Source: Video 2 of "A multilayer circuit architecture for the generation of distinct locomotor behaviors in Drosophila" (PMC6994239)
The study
The authors record the activity of individual body wall muscles in Drosophila larvae during forward and backward crawling, and map the motor and premotor neurons that drive them by electron microscopy, network modelling and neuronal calcium imaging.

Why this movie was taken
It is an example of the muscle recordings, here during backward locomotion (Video 1 is the forward counterpart). An intact second-instar larva lies on an agarose pad, gently held under a cover glass; imaging used a 10x objective. Body wall muscles express the calcium indicator GCaMP6f and the reference mCherry under R44H10-LexA, whose muscle expression varies; larvae with dense expression were analysed. Single panel, dorsolateral view, anterior left; this mounting excludes the most ventral muscles. Colour shows normalized ΔF/F from 0 (dark blue) to 1 (yellow); the paper normalizes GCaMP6f to mCherry, presumably here too. The printed clock runs from 0.00 to 19.80 s. No scale bar is visible.

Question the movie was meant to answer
Which body wall muscles in view change their calcium signal during backward crawling, and when and where?

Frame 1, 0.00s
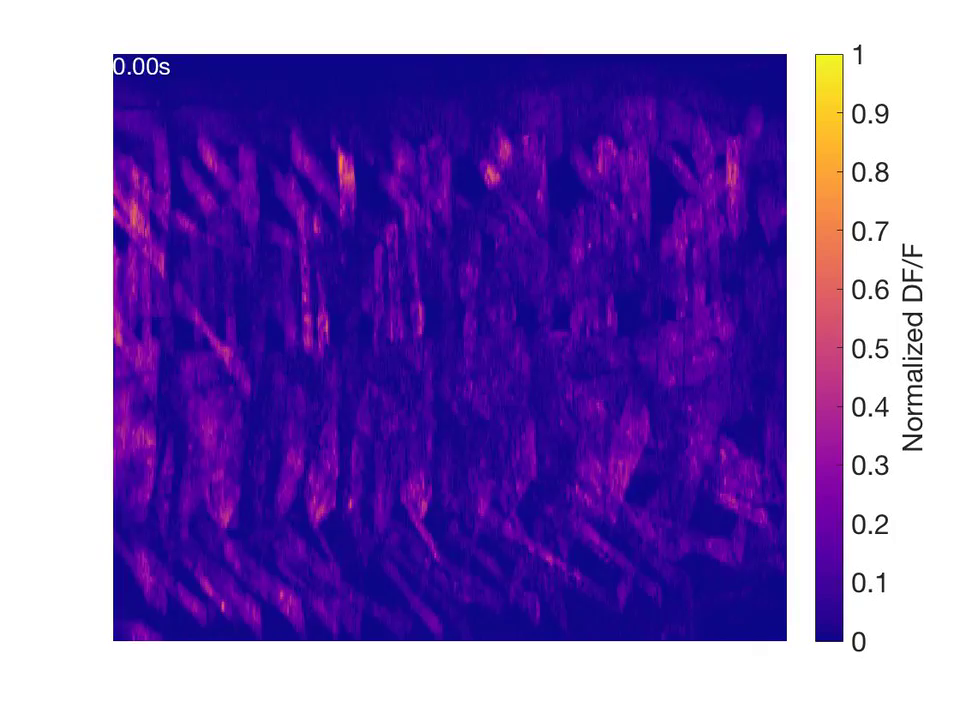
The system is the larval crawling musculature: about 30 body wall muscles per abdominal hemisegment, each a single multinucleate fibre, repeated along the body in longitudinal, oblique and transverse orientations. Glutamatergic motor neurons depolarize these fibres, and the resulting rise in cytosolic calcium drives contraction and brightens GCaMP6f. The ratio to mCherry should reduce apparent changes caused merely by a fibre shortening, thickening or moving. From other work, backward crawling is a wave of segmental contraction travelling from head to tail, with premotor circuits setting the order in which muscles within each segment are recruited. The recording asks which visible muscles join that wave, and when.

At the start, most of the musculature is near rest: most fibres read below about 0.3, and no segment is active as a complete band. The segmental repeat is nevertheless clear, with slanted fibres near both margins and groups of narrow fibres between them running around the body, probably the lateral transverse muscles. Several fibres carry local patches of about 0.5–0.7, and the most anterior segment in view is somewhat raised. That could be early recruitment or residual calcium from earlier activity; patchiness within fibres could also reflect uneven expression or ratio noise. One frame cannot establish a wave or its direction.

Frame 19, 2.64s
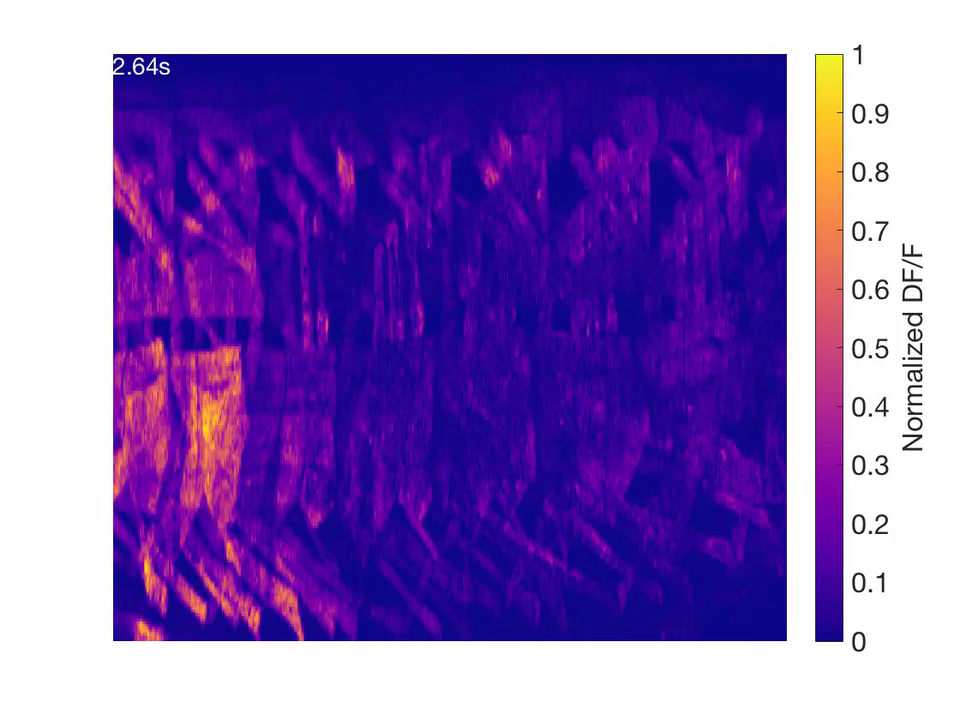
A backward wave is probably starting: fibres of the two most anterior visible segments have switched on almost together, while posterior segments stay near rest. Slanted fibres along the margin nearer the broad muscles lead, several neighbours rising at about 1.3–1.5 s. The broad, probably longitudinal muscles follow from about 1.5 s; the foremost segment's are ahead by only about 0.2–0.3 s, then the second overtakes it and reaches about 0.7–0.9 in its brightest part by 2.64 s. The third segment shows only a faint increase. The lag between the first two segments is close to the frame interval, so they are nearly co-recruited; the clearer sign of head-to-tail spread is the much weaker third segment. The narrow, probably transverse fibres farther back barely change, so recruitment there has not begun.

Before this, single fibres in several segments, most clearly a posterior oblique one between about 0.4 and 1.3 s, brightened and faded without their neighbours, perhaps isolated motor neuron firing. The anterior elevation at 0 s dimmed a little before the wave began, so it was probably residual or unrelated calcium. Patches that barely changed over these 2.6 s could be residual calcium too, or expression or ratio noise.

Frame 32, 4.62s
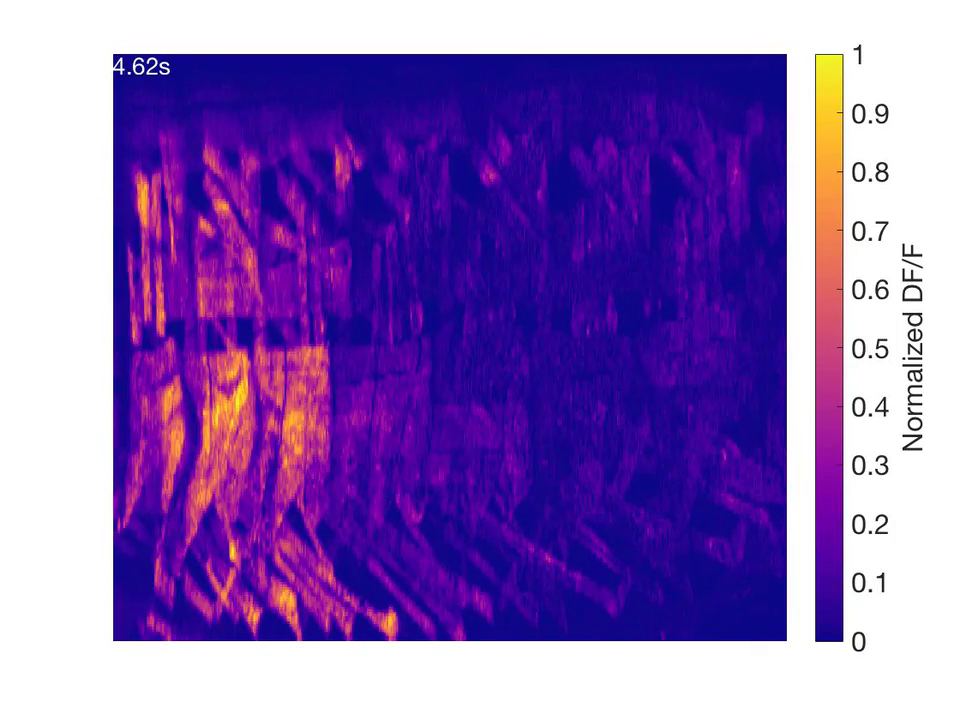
The calcium wave is advancing tailward, supporting the earlier reading of a backward wave. Broad, probably longitudinal muscles in the third visible segment climb from about 0.2–0.3 to 0.6–0.8, mostly after 3.5 s and roughly 2 s behind the second segment. Fainter rises have begun in the fourth and perhaps fifth segments. The first two segments stay active, so motor drive, slow calcium and GCaMP6f decay, or both make neighbouring segments overlap. The third segment narrows along the body axis and the segments ahead shift toward the tail, as expected if calcium is producing contraction.

Recruitment within segments is also staggered. A slanted fibre near the third segment's margin brightens at one end by about 3.3 s, before the broad muscles peak. Narrow, probably transverse fibres in the foremost segment become strong only by about 4.2–4.6 s, although movement into view may contribute. Other work found late transverse recruitment, probably through delayed premotor excitation or release from inhibition.

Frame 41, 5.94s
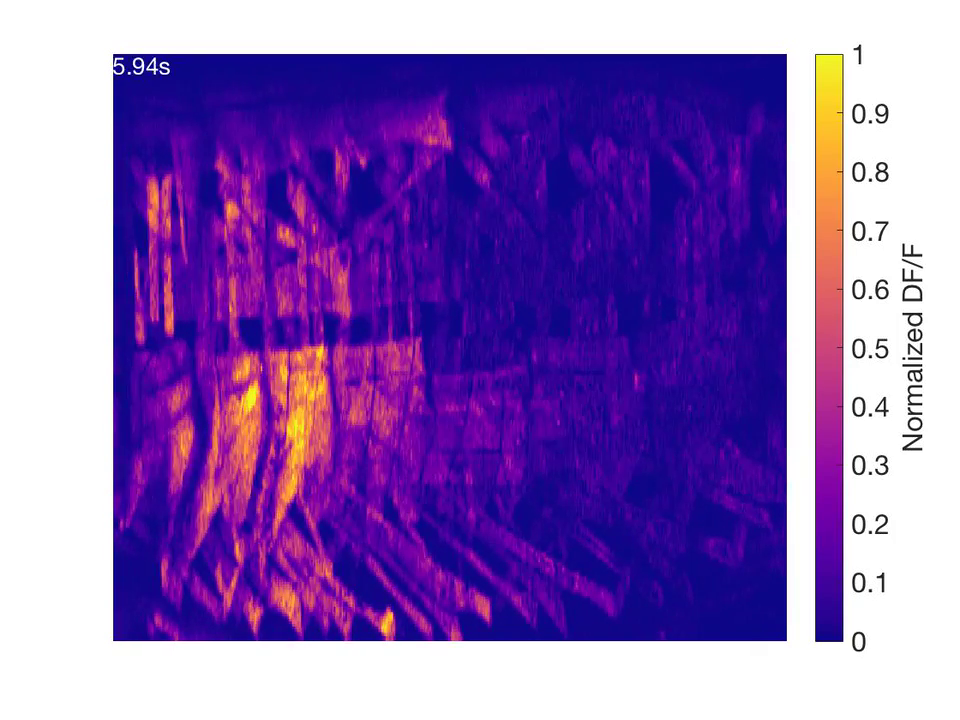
The contraction wave has moved on by about one segment. Broad longitudinal muscles in the third visible segment peak at about 0.8–1.0, while those in the fourth climb from about 0.2 to 0.4–0.6. The fifth reaches only about 0.3, and the sixth is barely raised. The third segment's front border moves tailward while its rear border stays nearly still, so it is shortening against less active segments behind.

The fourth segment is recruited gradually and across several muscle groups: slanted fibres near both margins brighten with its broad muscles, and one marginal fibre rises most at its posterior end. Its narrow, probably transverse fibres remain dim, consistent with the late recruitment noted earlier.

In the segments the front has already passed, decay is slow and uneven. Broad fibres across the dark gap in the second segment dim as their third-segment counterparts brighten, yet the second segment's strongest longitudinal muscles stay high. That overlap could be sustained motor drive or slow calcium and indicator decay; calcium alone cannot separate them.

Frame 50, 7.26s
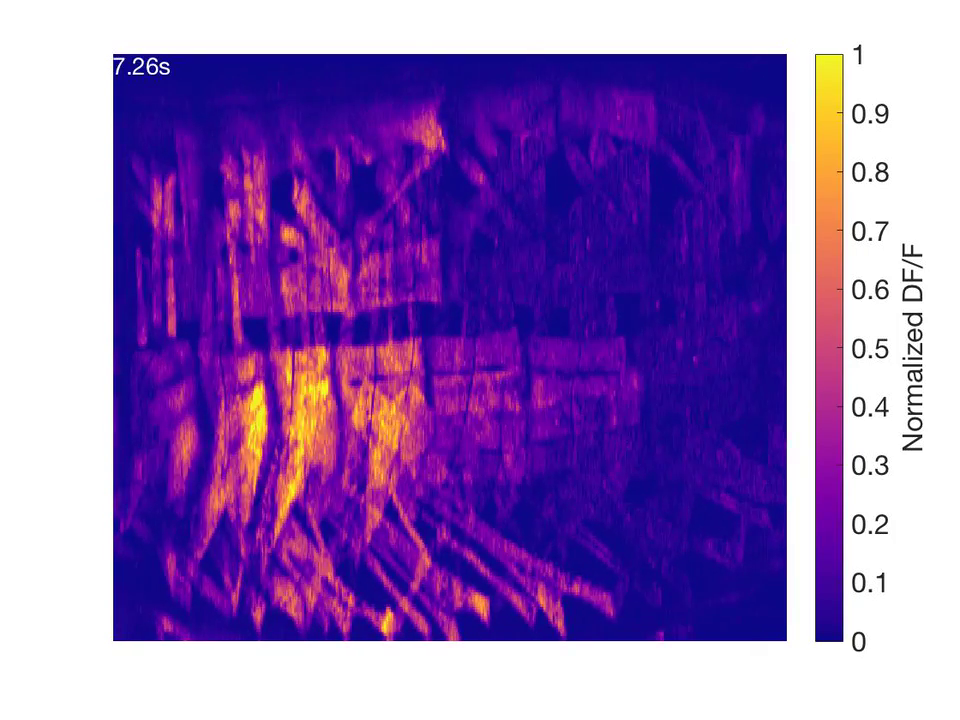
The wave has reached the fourth visible segment: its broad, probably longitudinal muscles climb from about 0.4–0.6 to 0.7–0.9, mostly after 6.2 s. Their counterparts across the dark gap reach only about 0.4–0.5, so recruitment is uneven within the segment. Slanted fibres at its margin brighten with them. The segment has shortened by less than a tenth so far, perhaps because force lags calcium or is still too weak to overcome the load.

The fifth and sixth segments' longitudinals rise together, starting at about 6.2 s, to only about 0.2–0.3, probably reflecting weak early motor drive ahead of the main contraction.

In the second segment, narrow, probably transverse fibres strengthen to about 0.6–0.7 while those in the foremost segment fade. They follow their own longitudinal muscles by several seconds, supporting late transverse recruitment that itself travels tailward.

The second segment's strongest longitudinal fibres rise again toward 0.9–1.0. Slow decay alone would not produce a second rise, so continued motor drive is more likely there.

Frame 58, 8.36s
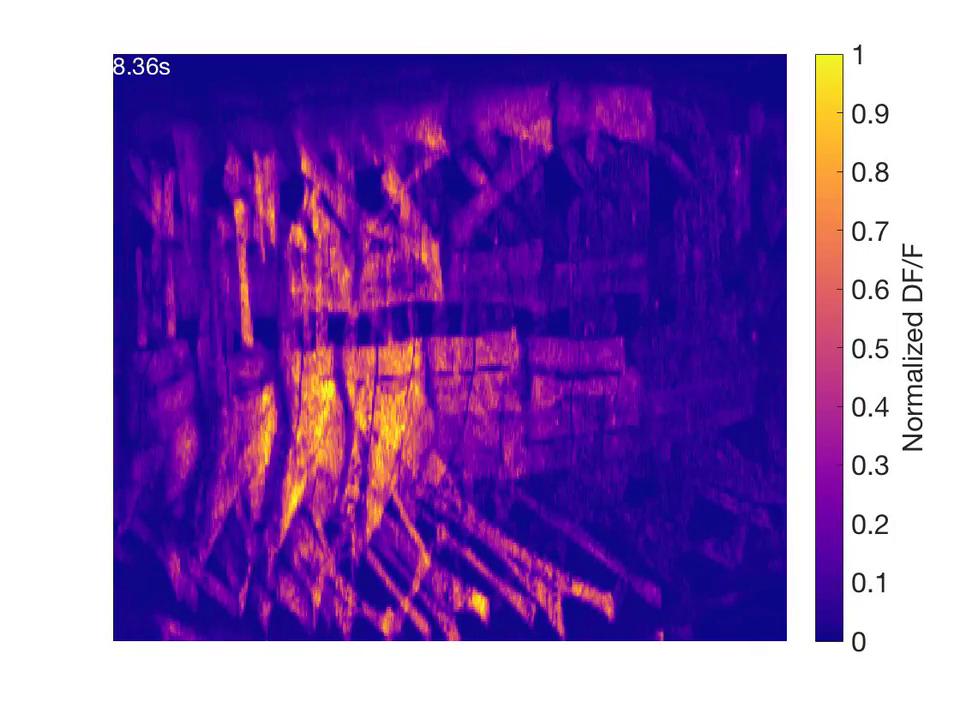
The fourth visible segment is now near full recruitment: its broad, probably longitudinal muscles reach about 0.8–1.0, rivalling the third segment's. Their counterparts across the dark gap rise to about 0.5–0.6, joined by a slanted fibre at their rear edge, so some of the unevenness noted earlier was a lag. The fourth segment is shortening gradually: its front border creeps tailward against a nearly still rear border, leaving it about a tenth shorter than at about 5 s. Shortening therefore trails calcium rather than waiting for it to peak. The third's front border also keeps moving tailward.

Ahead of the front, the fifth segment's longitudinal muscles climb to about 0.4–0.5 and the sixth's to 0.3–0.4. Broad fibres near the far margin of both segments rise alongside them, suggesting that motor drive reaches several longitudinal groups well before strong contraction.

Behind the front, one narrow, probably transverse fibre in the second segment strengthens to about 0.7–0.8 while its longitudinal muscles begin to dim, probably as their motor drive wanes. Narrow fibres crossing the gap in the third segment also start to brighten by 8.36 s, extending the late transverse recruitment one segment tailward.

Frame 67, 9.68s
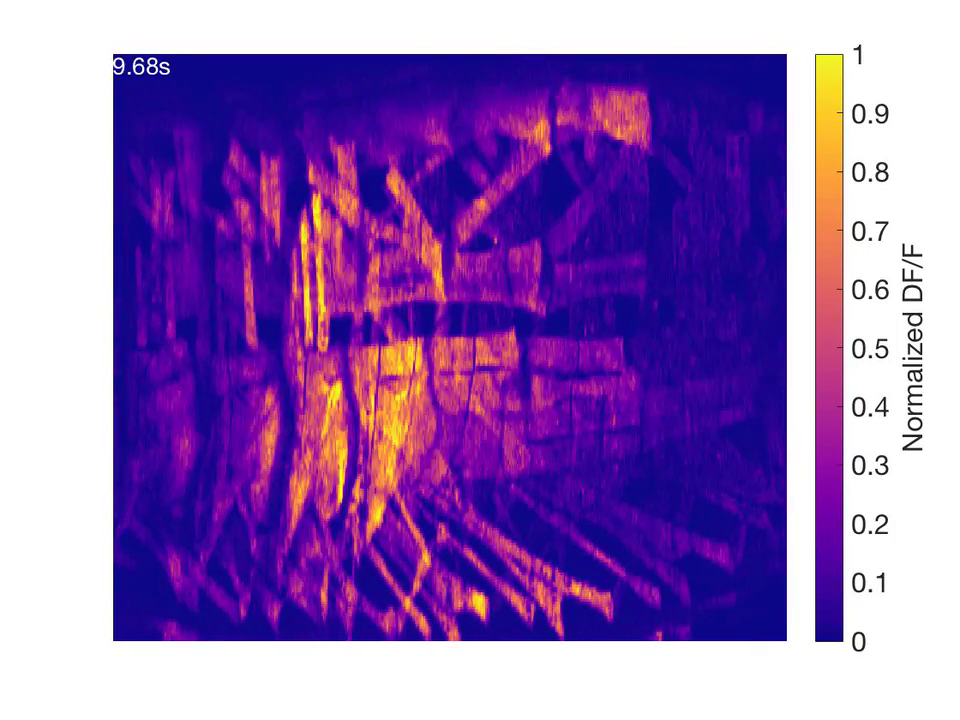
The third visible segment has switched on its narrow, probably transverse muscles strongly. Two neighbouring fibres crossing the dark gap climb together to about 0.8–1.0, mostly by 9.2–9.7 s, while the second segment's counterpart fades to about 0.5–0.6. They rise within roughly a second, faster than the longitudinal muscles did, and peak after them. Parts of the third segment's longitudinal group now dim, but other fibres stay near 0.9–1.0, so the two phases overlap. This suggests a delayed but strong premotor input, perhaps release from inhibition, repeated segment by segment.

The fourth segment's longitudinal muscles reach about 0.9–1.0, with its transverse fibres still weak, in keeping with that order. In the fifth segment, longitudinal fibres beside the gap reach about 0.5–0.6, ahead of those farther away, and an oblique fibre toward the far margin doubles to about 0.4–0.5. The sixth segment's far-marginal broad muscle rises to about 0.5–0.7 while its other longitudinals stay near 0.2–0.3. These groups began to rise within about a second of one another, so the difference is in how steeply drive or calcium builds in each muscle, not in which one the front reached first.

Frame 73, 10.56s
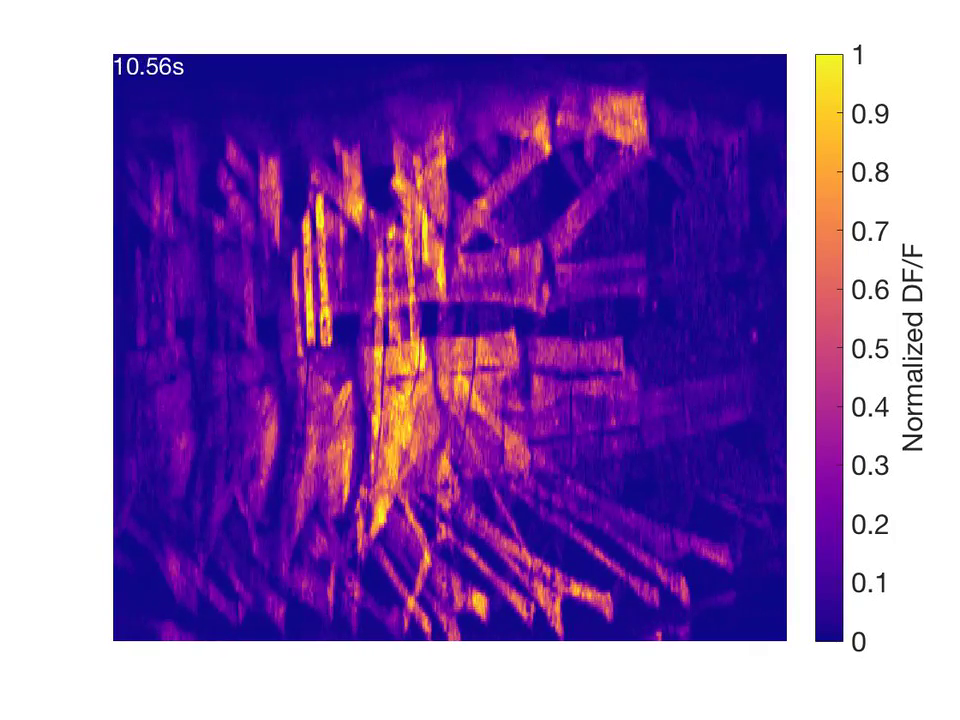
The fourth visible segment has entered its transverse phase. Its narrow, probably transverse fibres crossing the dark gap, weak at 9.68 s, switch on from front to rear: the foremost brightens by about 10.1 s, and its neighbours reach about 0.7–0.9 by 10.56 s. This follows the third segment's equivalent recruitment by roughly 1.5 s, while the fourth's longitudinal muscles are still near 0.9. Short fibres at the segment's rear border, beyond the transverse ones, jump from near 0.1 to about 0.4 on average in the same half second, so they probably share this late drive. The repeat strengthens the case for a delayed premotor input that travels tailward with the wave. The fourth segment's front border now moves tailward faster than its rear border, so shortening, slight until about 9 s, speeds up and reaches about a fifth of the segment's length.

In the third segment, longitudinal muscles fall to about 0.5–0.7 while transverse fibres stay near 0.8–1.0, so the two groups are released separately.

Ahead, an oblique fibre crossing the fifth segment's longitudinal group rises to about 0.7–0.8, and the sixth's far-marginal oblique to about 0.3–0.4. The seventh's longitudinals lift only faintly, probably early motor drive.

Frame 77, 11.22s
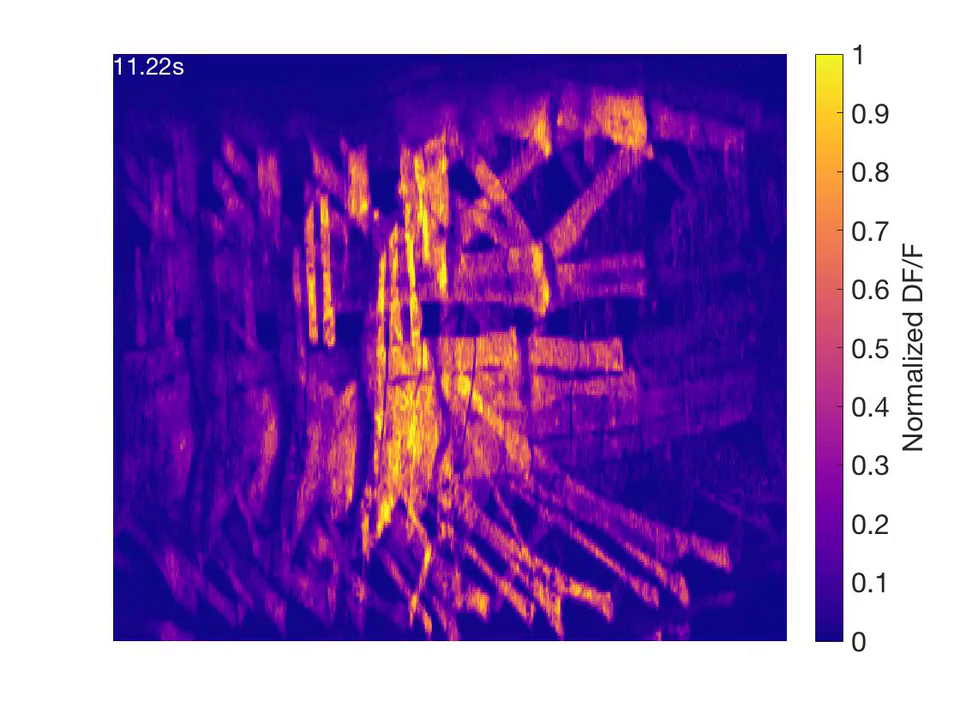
The fifth visible segment is being drawn into the wave one muscle group at a time. An oblique fibre between the dark gap and the margin, barely above background at 10.56 s, switches on mostly after 10.8 s and reaches about 0.7 by 11.22 s, crossing an oppositely slanted fibre that was already active. Within one segment, then, obliques of different orientation start at different times, probably because their motor neurons receive different premotor input. The rear edge of the longitudinal muscle where the new fibre ends rises to about 0.8–0.9, possibly because the two overlap there. The longitudinals on the other side of the gap reach about 0.7–0.8.

In the fourth segment, longitudinal and transverse fibres are now active together near 1.0, and its front border creeps tailward as shortening continues. The third segment's transverse fibres begin to fade, to about 0.7–0.8.

The sixth segment's longitudinals beside the gap climb to about 0.5–0.6 and its oblique to a similar level, while the seventh's far-marginal muscle lifts to about 0.3, still weak early drive.

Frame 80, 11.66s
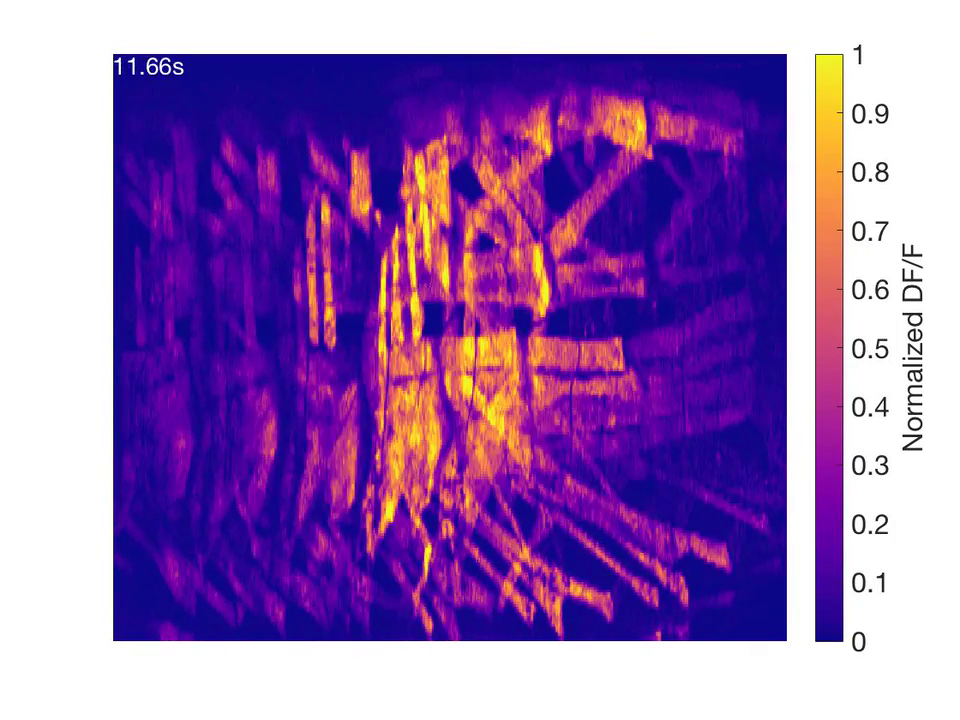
The fifth visible segment is entering its transverse phase while its longitudinal group is still climbing. A narrow, probably transverse fibre near the segment's front, indistinct until 11.44 s, switches on by 11.66 s, reaching about 0.6–0.7 beside the dark gap and less where it crosses it. It follows the fourth segment's foremost transverse fibre by about 1.5 s, again front fibre first, which supports a delayed premotor command passed tailward. The longitudinal muscles it meets across the gap rise to about 0.8–0.9, with the brightest strip in line with it, so some of that peak may be the overlapping fibre's signal. The newly recruited oblique also strengthens to about 0.9–1.0 along its middle.

The fourth segment's longitudinals begin to dim slightly while its transverse fibres stay near 1.0, possibly the start of the separate release seen in the third. Farther back, the seventh segment's far-marginal muscle rises to about 0.5–0.6, well ahead of its other longitudinals at 0.2–0.3, so early drive again favours that group.

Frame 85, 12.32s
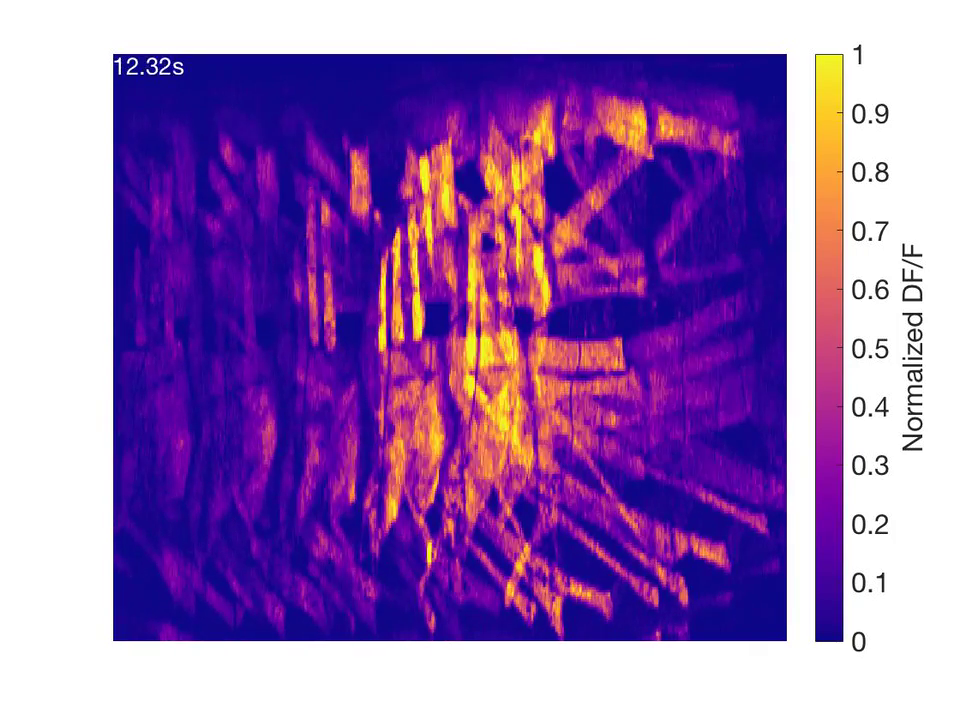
The fifth visible segment completes its switch into the transverse phase. Its foremost narrow, probably transverse fibre strengthens until it spans the dark gap at about 0.8–1.0, and fibres farther back follow, one climbing from near background to about 0.9–1.0 after 11.9 s. This is the third consecutive segment with strong late transverse recruitment, and the front fibre leads as it did in the fourth, which fits a delayed premotor command relayed tailward. The segment's longitudinals also rise to about 0.8–1.0 on the side of the gap where they are broadest, so the groups are co-active rather than strictly alternating. The segment is now about 15% shorter than before the wave arrived, with most of that shortening in the last two seconds, so movement trails the slow longitudinal calcium rise and overlaps the start of the transverse phase.

The fourth segment's longitudinals fall to about 0.7–0.8 at their brightest while its transverse fibres stay near 0.9–1.0, supporting separate release. The third's transverse fibres drop to about 0.5.

Ahead, the seventh segment's far-marginal muscle averages about 0.4, higher in places, and an oblique beside it begins a faint rise, while its longitudinals near the gap average only 0.1–0.2.

